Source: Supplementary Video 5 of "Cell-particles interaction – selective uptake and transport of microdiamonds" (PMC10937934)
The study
The authors film and stain cultured mouse embryonic fibroblasts (MEF 3T3) given micrometre-sized particles, microdiamonds or latex beads, to study how cells and particles interact and whether the motor proteins myosin-II and myosin-X take part.

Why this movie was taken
It belongs to the test of myosin-II. Cells on a glass-bottom dish were treated with Blebbistatin, a myosin-II inhibitor (20 µM); about 45 min later, carboxylated fluorescent microdiamonds (nominal size 1 µm, 5 µg/mL) were added. Cells are unlabelled in a grey transmitted-light image (exact contrast mode not stated). Red is the microdiamonds' own fluorescence from nitrogen-vacancy centres; particles may also look bright white in the grey image. Single panel, 40× objective, kept at 37 °C and 5% CO2. One image every 10 min; the printed clock runs from 0 to 1320 min (22 h). How clock zero relates to the time of drug addition is not stated. Scale bar 10 µm.

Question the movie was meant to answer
How do cells with myosin-II inhibited look and behave over time, and how, if at all, do they interact with the microdiamonds around them?

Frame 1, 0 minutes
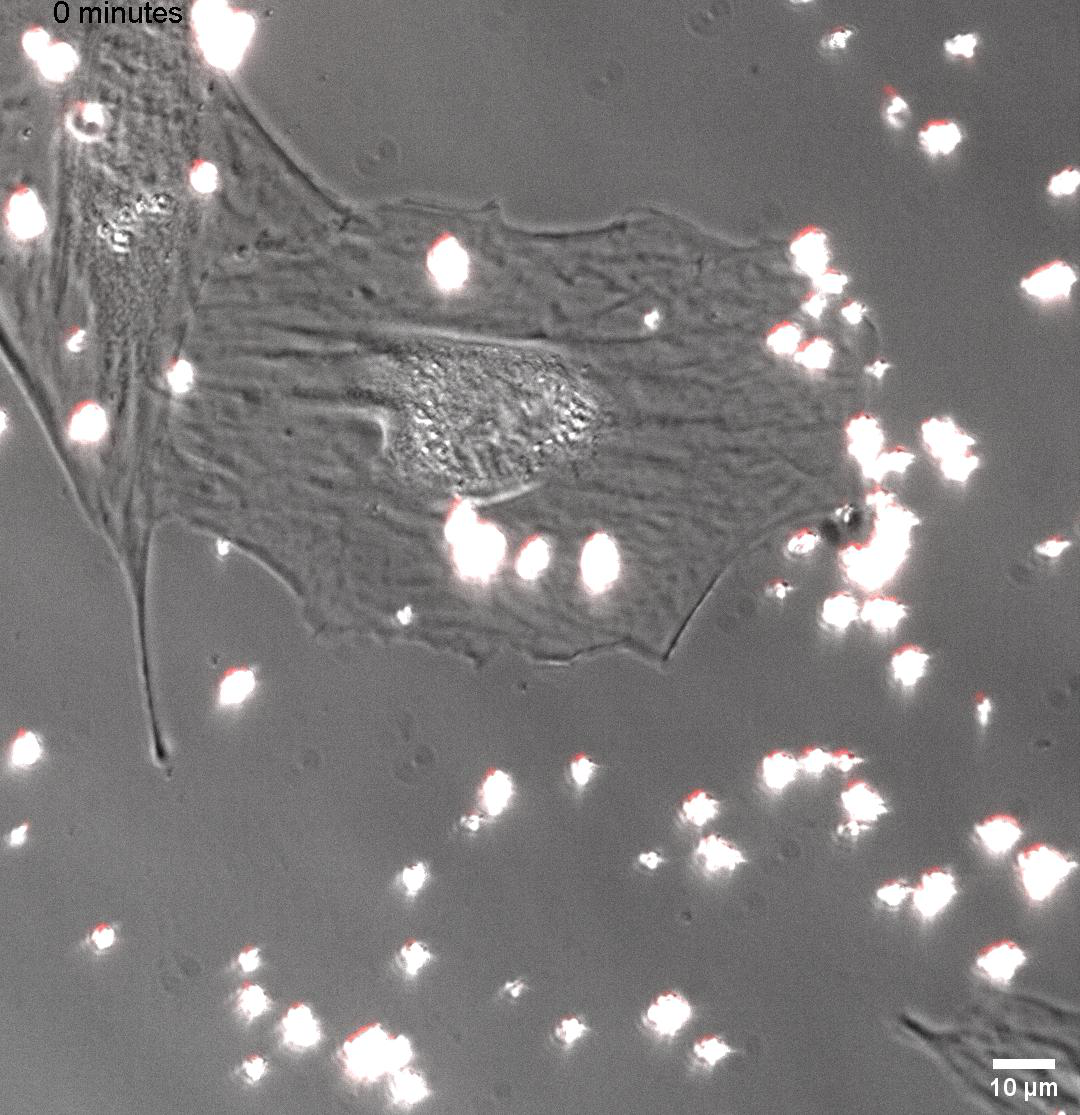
These mouse fibroblasts crawl by pushing a thin actin-rich lamella forward, gripping the glass through integrin adhesions, and using myosin-II to pull on actin bundles, which tensions the cell and retracts its rear. Blebbistatin holds myosin-II in a state that binds actin weakly, so actin can still polymerise while contraction fails. The experiment asks what such cells can still do: keep their shape, move, and gather or engulf the microdiamonds settled around them.

At clock zero the central fibroblast is still broadly spread, roughly 110 µm long, with a thin lamella around a thick, granular centre that probably holds the nucleus and organelles. Long parallel streaks, probably actin bundles, cross the lamella, and its margin bows inward between pointed corners, as edges do when strung between adhesions under tension. Some tension therefore seems to remain, either because inhibition is incomplete or because existing adhesions and bundles have not yet come apart. A neighbour overlaps or abuts it and trails a narrow tail; a third cell just enters the field.

Microdiamonds, many of them in clumps well above 1 µm, lie on bare glass, over the cells and along the central cell's far margin. One frame cannot show whether those were gathered there or simply landed, nor whether any are internalised.

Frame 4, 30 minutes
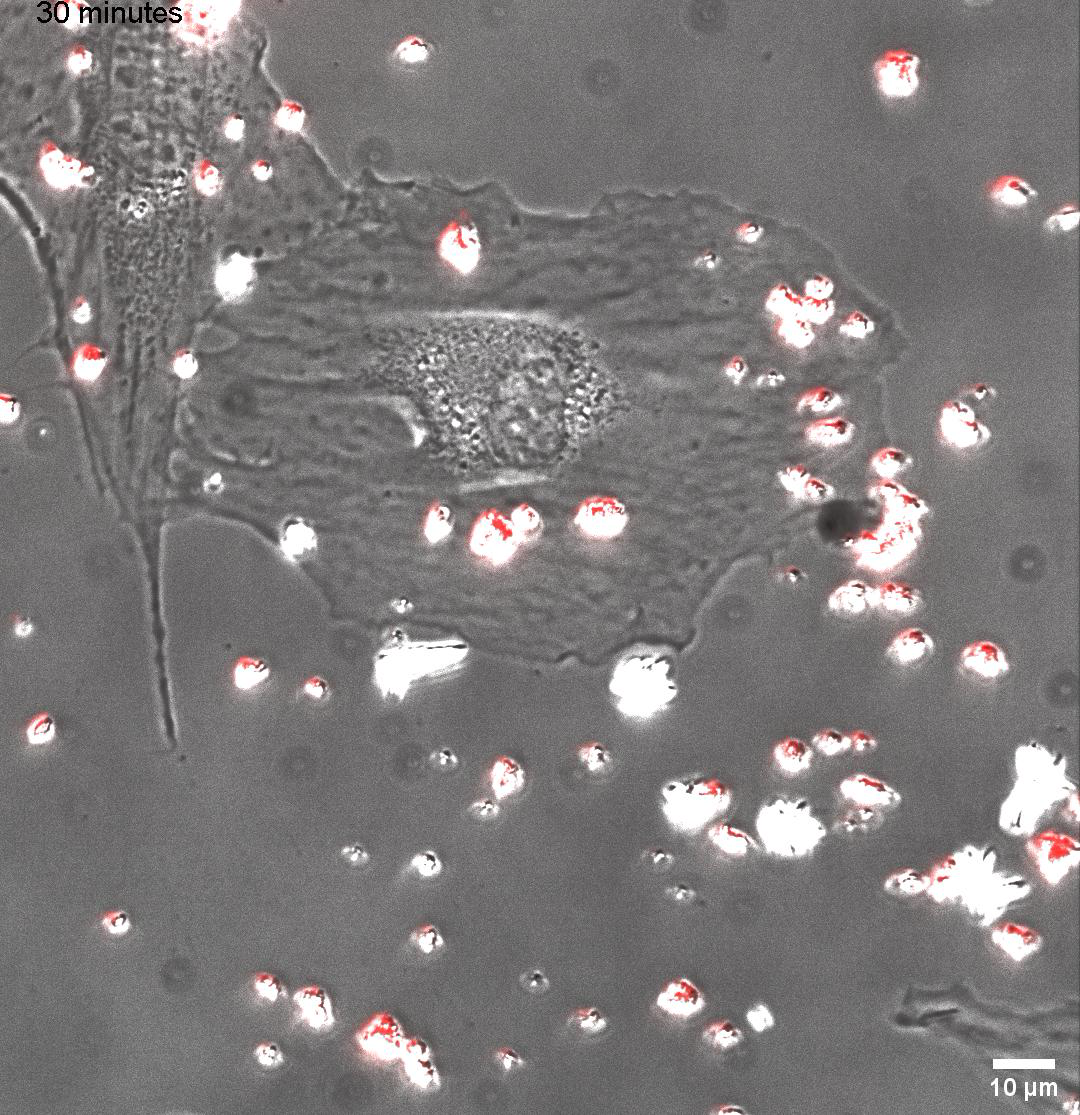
The central fibroblast is relaxing its edge while still pushing its lamella outward, as expected if contraction is failing faster than actin assembly. The taut arc beside its lower pointed corner has become wavy and has moved out by about 5 µm, and the lamella's far margin has crept forward too. The neighbour's tail stays extended, consistent with weak rear retraction.

Several microdiamonds that lay at the far margin now sit inside it, some roughly 8 µm inward relative to particles on bare glass, while the largest clump there has not moved. Margin advance alone would not carry them that far. Rearward actin flow, driven by polymerisation and coupled to particles on the cell surface, could: in Swiss 3T3 fibroblasts, beads placed at the lamellipodial edge moved inward only slightly more slowly under blebbistatin (PMC5299216). Internalisation remains undetermined.

The large, jagged objects that came down onto the glass and the cell's edge lack clear microdiamond fluorescence; they may be blebbistatin, which precipitates above about 10 µM into aggregates that cling to surfaces (PMC4886532).

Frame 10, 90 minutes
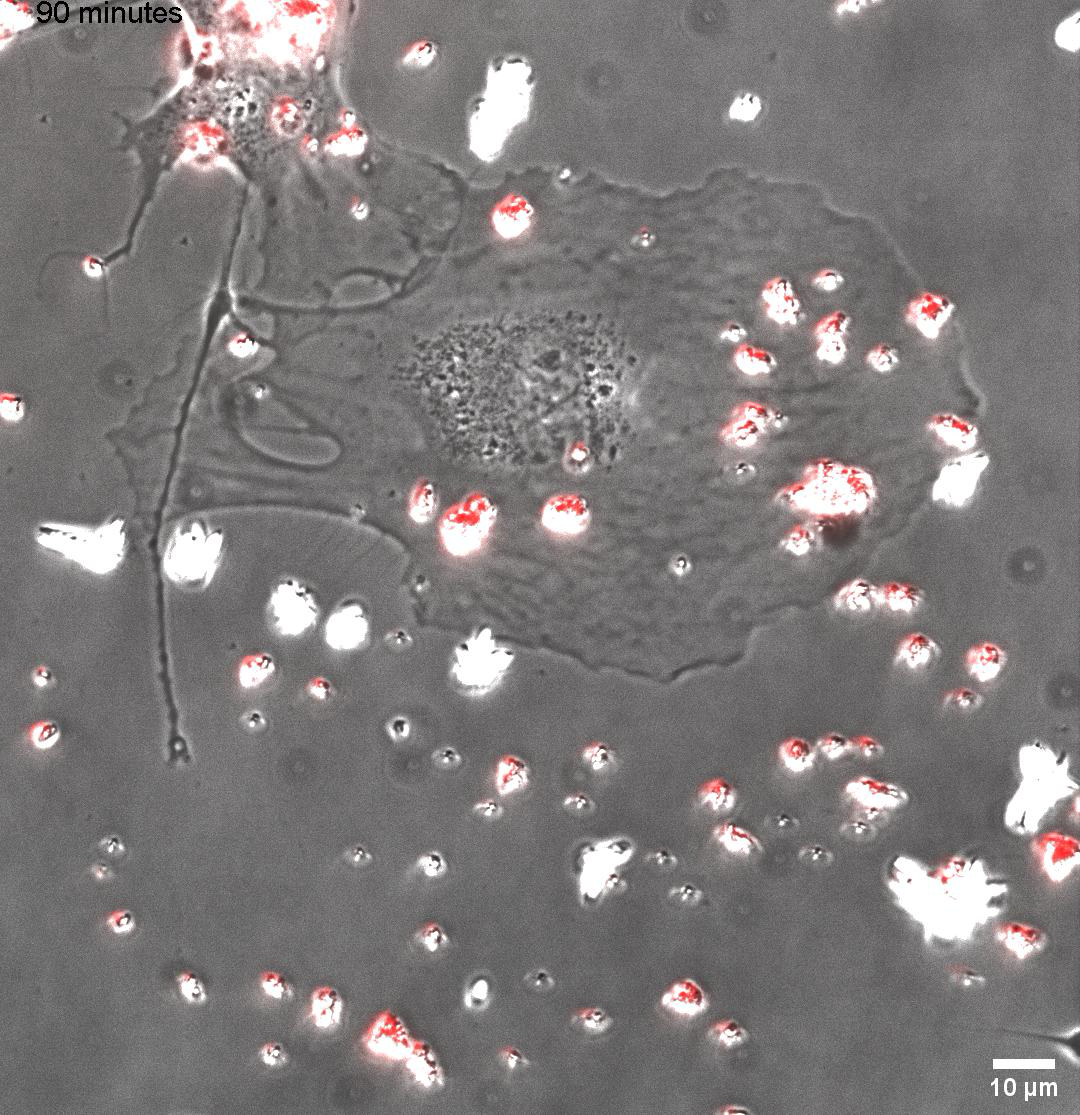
The central fibroblast keeps protruding while its contractile architecture fades unevenly, so actin assembly is outlasting most of its tension. Its far margin advanced about 13 µm, the streaks in the lamella became fainter, and the bright ridges flanking the nucleus vanished, suggesting the thick centre flattened. Tension returned briefly, however: at 60 minutes the edge beside the lower corner was again drawn straight and sharply pointed, then softened by 80 minutes, so some contraction or tethering remained. The nucleus barely moved, and the bay beside the overlapped end widened.

Microdiamonds behind the leading margin travelled about 10-14 µm toward the nucleus while those on bare glass stayed put. Some moved steadily at about 0.2 µm/min, but the largest clump stayed at the margin until 40 minutes and then jumped at least 7 µm inward by 50. Movement against the margin favours rearward actin flow carrying bound particles. It is far slower than the roughly 4 µm/min of beads at untreated Swiss 3T3 lamellipodial edges (PMC5299216), and in U2OS cells flow in the lamella needed a minimum of myosin activity (PMC3726642), so residual myosin-II may contribute. Transport inside the cell remains possible.

The neighbour withdrew its body but not its tail, leaving thin, branched processes still anchored at the tip, as expected if rear retraction is weak; residual contraction or protrusion elsewhere could have drawn the body away. Microdiamonds are now heaped on or in that body.

The jagged objects keep shifting between frames, so most are not firmly attached.

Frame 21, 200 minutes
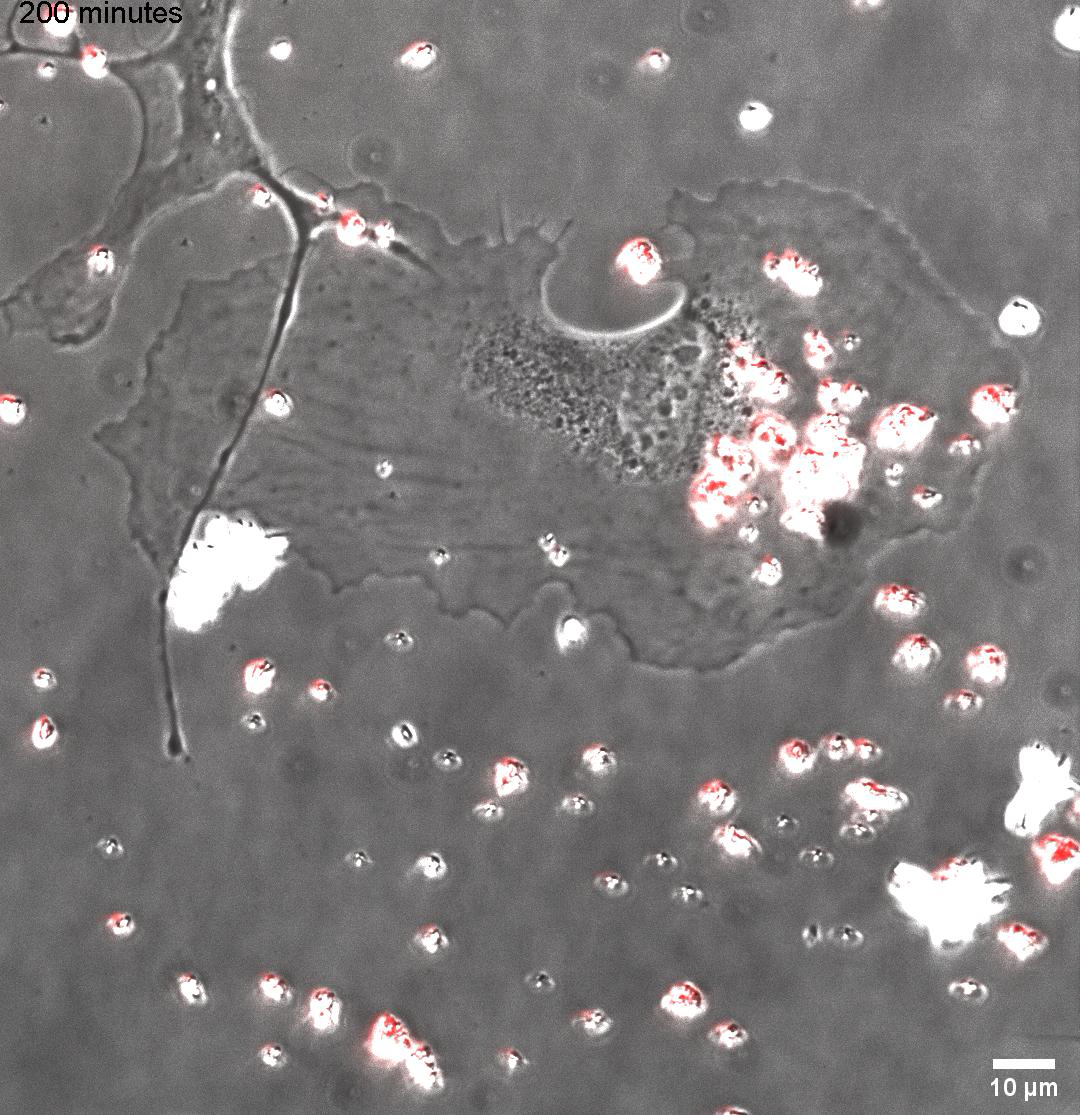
The central fibroblast is gathering its microdiamonds just ahead of the nucleus, so long-range collection continues under blebbistatin. Clumps that lay beside and behind the nucleus moved roughly 40 µm forward and overtook it. Near the leading margin particles diverged: a newly covered clump came about 9 µm inward within 50 minutes, while another rode roughly 10 µm outward with the advancing edge. The nucleus itself advanced about 20 µm, with granular cytoplasm trailing behind. Simple rearward flow is therefore too narrow an explanation: centripetal actin flow from several margins could explain the convergence, as could dynein carrying internalised particles along microtubules toward the centrosome, and local attachment to the edge must explain the exception.

The margins are remodelling independently. New lamella filled the lower bay near the overlapped end; farther forward, the edge bowed inward, then largely refilled. Fine parallel streaks still crossed the lamella toward the overlapped end at 160 minutes, so some bundles probably survive. A deep notch opened beside the nucleus, apparently leaving one clump outside the cell, which suggests it had not been fully internalised. These retractions may reflect residual tension or local adhesion loss.

The neighbour's particle-laden body left the field, but its tail tip stayed anchored while its remaining processes stretched and a thin lamella spread from them.

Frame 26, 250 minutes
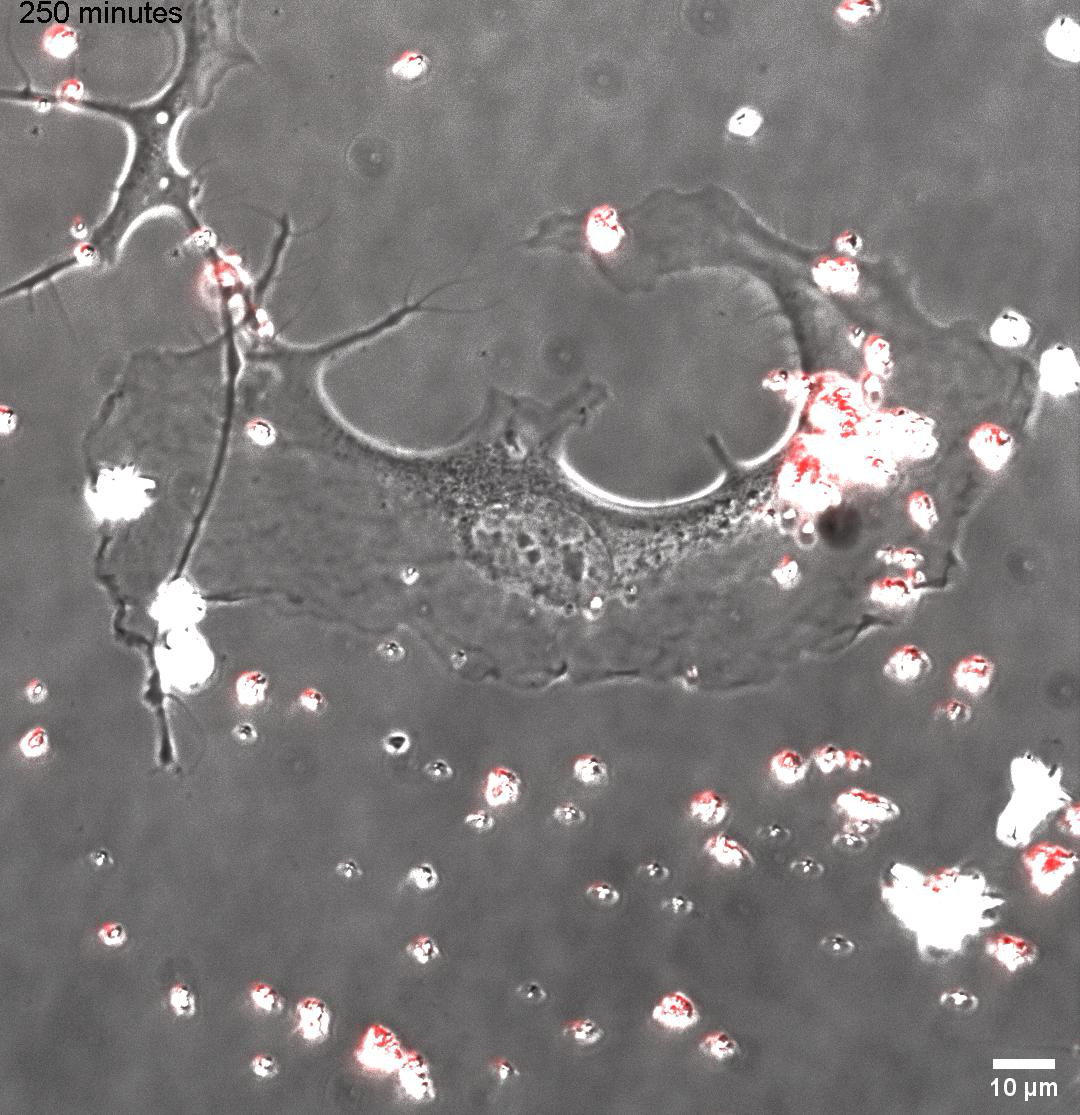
The central fibroblast is losing adhesion along its notched side, and the retreating edge is probably displacing the nucleus. The notch deepened steadily by about 25 µm in 50 minutes and widened into a smooth, thick-rimmed arc. Such a shape implies tension between anchored ends, from residual myosin-II or passive cortical and membrane tension. Actin assembly continues: spikes grew from the arc and became a small lamella dividing it, while the opposite margin advanced over particles.

The nucleus slid nearly 30 µm away from the notch and back toward the overlapped end, reversing its earlier advance. The microdiamonds instead merged into one compact mass that stayed toward the front, so they are not firmly coupled to the nucleus. Centrosomal collection remains possible if centrosome and nucleus separated. The excluded clump shifted several micrometres as lamella touched it, so surface contact alone can move particles.

The neighbour's recently spread lamella collapsed again into narrow, concave-sided processes, showing that its spreading was not stably anchored.

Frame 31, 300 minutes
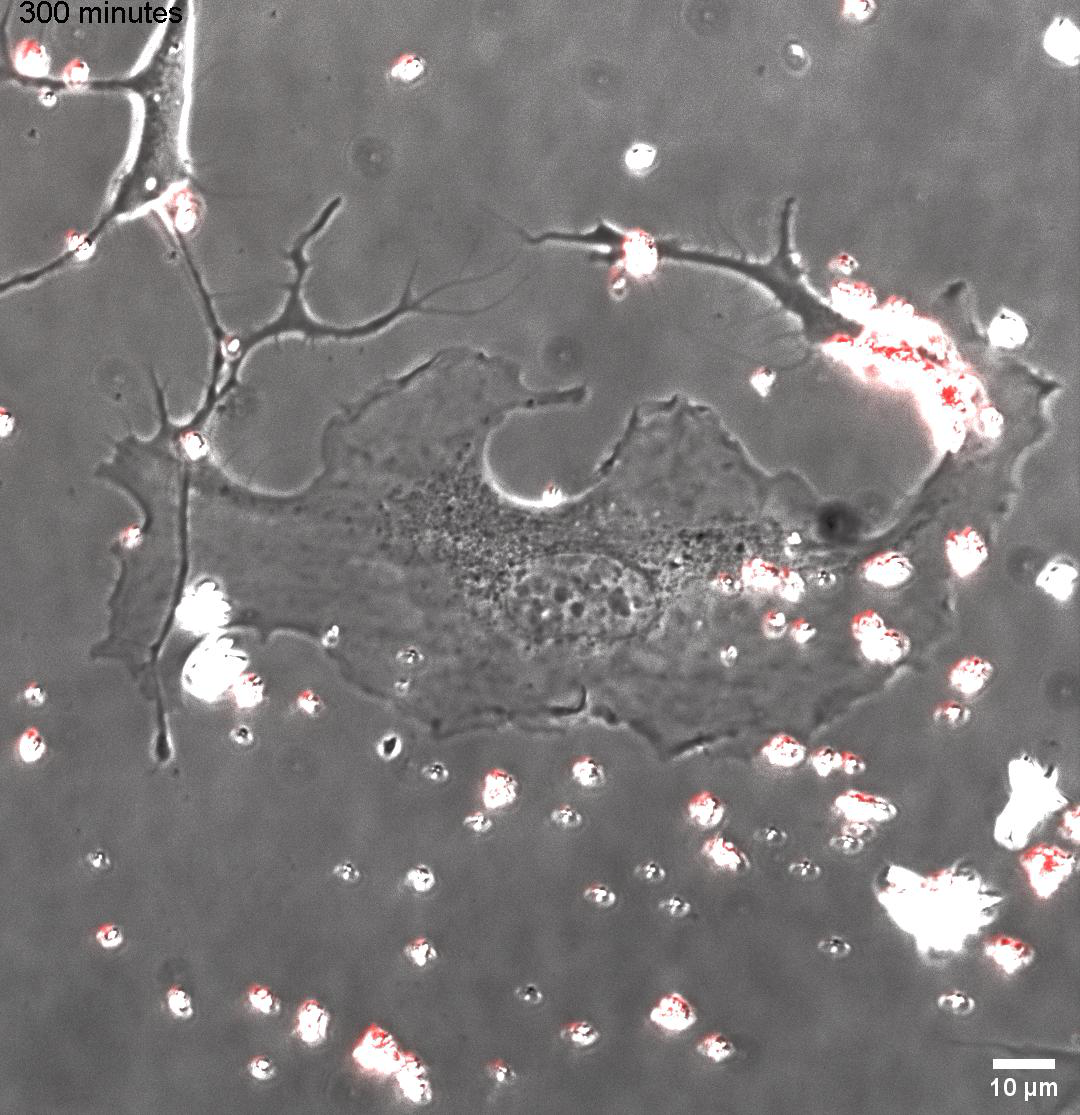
The central fibroblast is rebuilding lamella across its notch, so that retraction was reversible. Two lobes grew about 15-20 µm from the rim, probably by branched actin assembly, leaving a smooth bay between them. The opposite margin advanced roughly 10 µm, while the front arm collapsed into a narrow, branched process. Without myosin-II to coordinate its edges, the cell is probably switching each between spreading and collapse.

Its microdiamonds have divided. A few stayed with the granular cytoplasm near the nucleus, but the main mass moved about 17 µm into the base of the arm and stretched along it. This weakens the earlier centrosomal explanation for the main mass; deformation of the surrounding cytoplasm or cortex could have carried it. One clump stayed outside the retreating edge, probably because it was only surface-bound.

The neighbour briefly webbed its branches with lamella, then lost it again, while its tail tip remained anchored.

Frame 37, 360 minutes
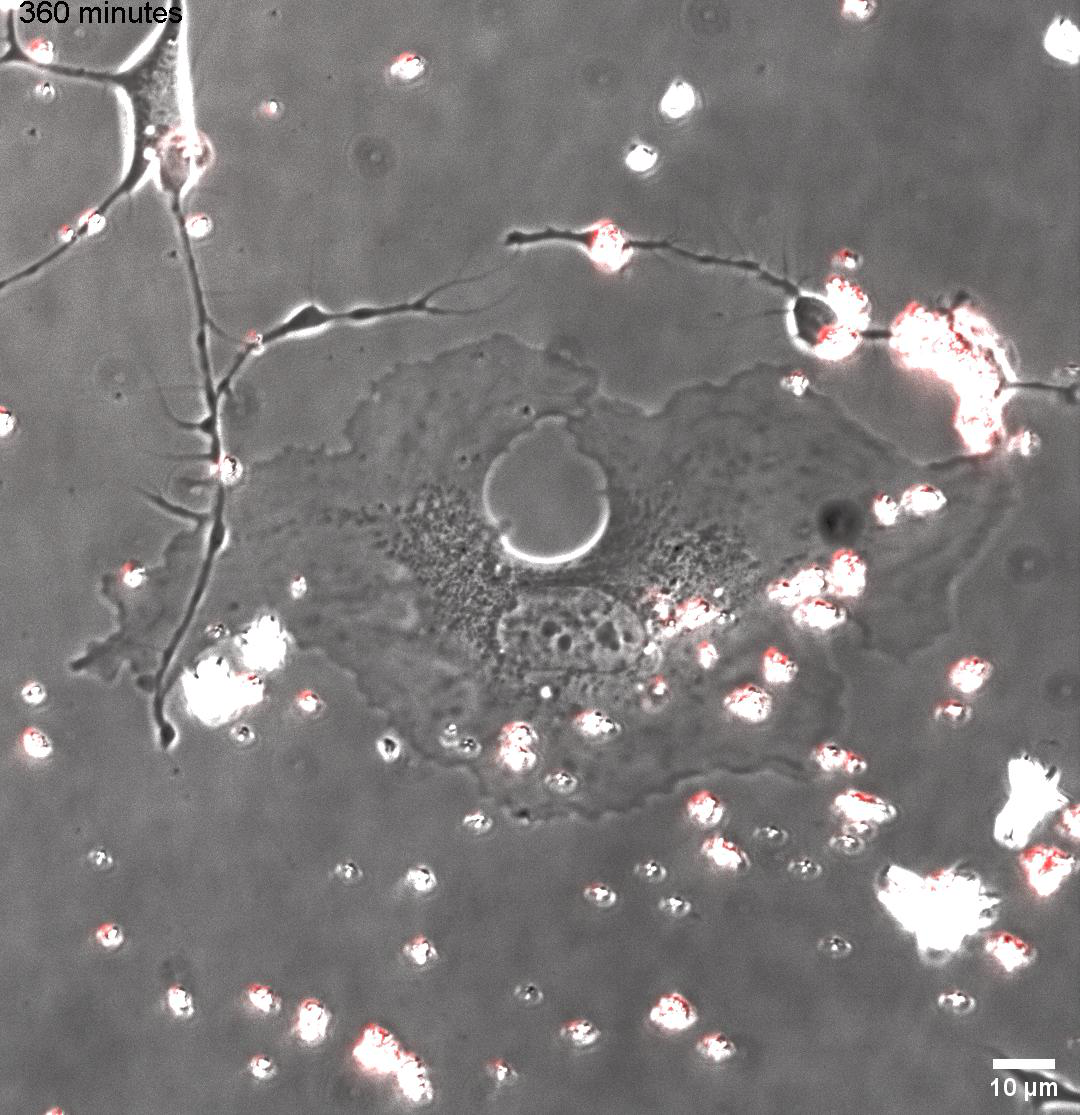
The central fibroblast has closed its notch by protrusion. The two lobes grew around the bay and met by about 340 minutes, enclosing a hole through which bare glass shows. Whether their membranes fused or only abut or overlap cannot be resolved. The hole then rounded and widened to about 20 µm instead of sealing, so rim tension, perhaps passive, probably still outweighs protrusion there.

The opposite margin advanced about 17 µm over particles that had lain on the glass, and several then moved 7-10 µm inward while uncovered neighbours stayed put. Clumps toward the front converged 10-20 µm toward the nucleus, and two left the main mass and followed the lamella inward. The rest stayed on the arm, which thinned to threads and separated one clump. Transport thus seems to need broad lamella, which favours actin flow carrying attached particles, though dynein-driven movement of internalised ones is not excluded.

The neighbour's branches thinned and simplified, but its tail tip held.

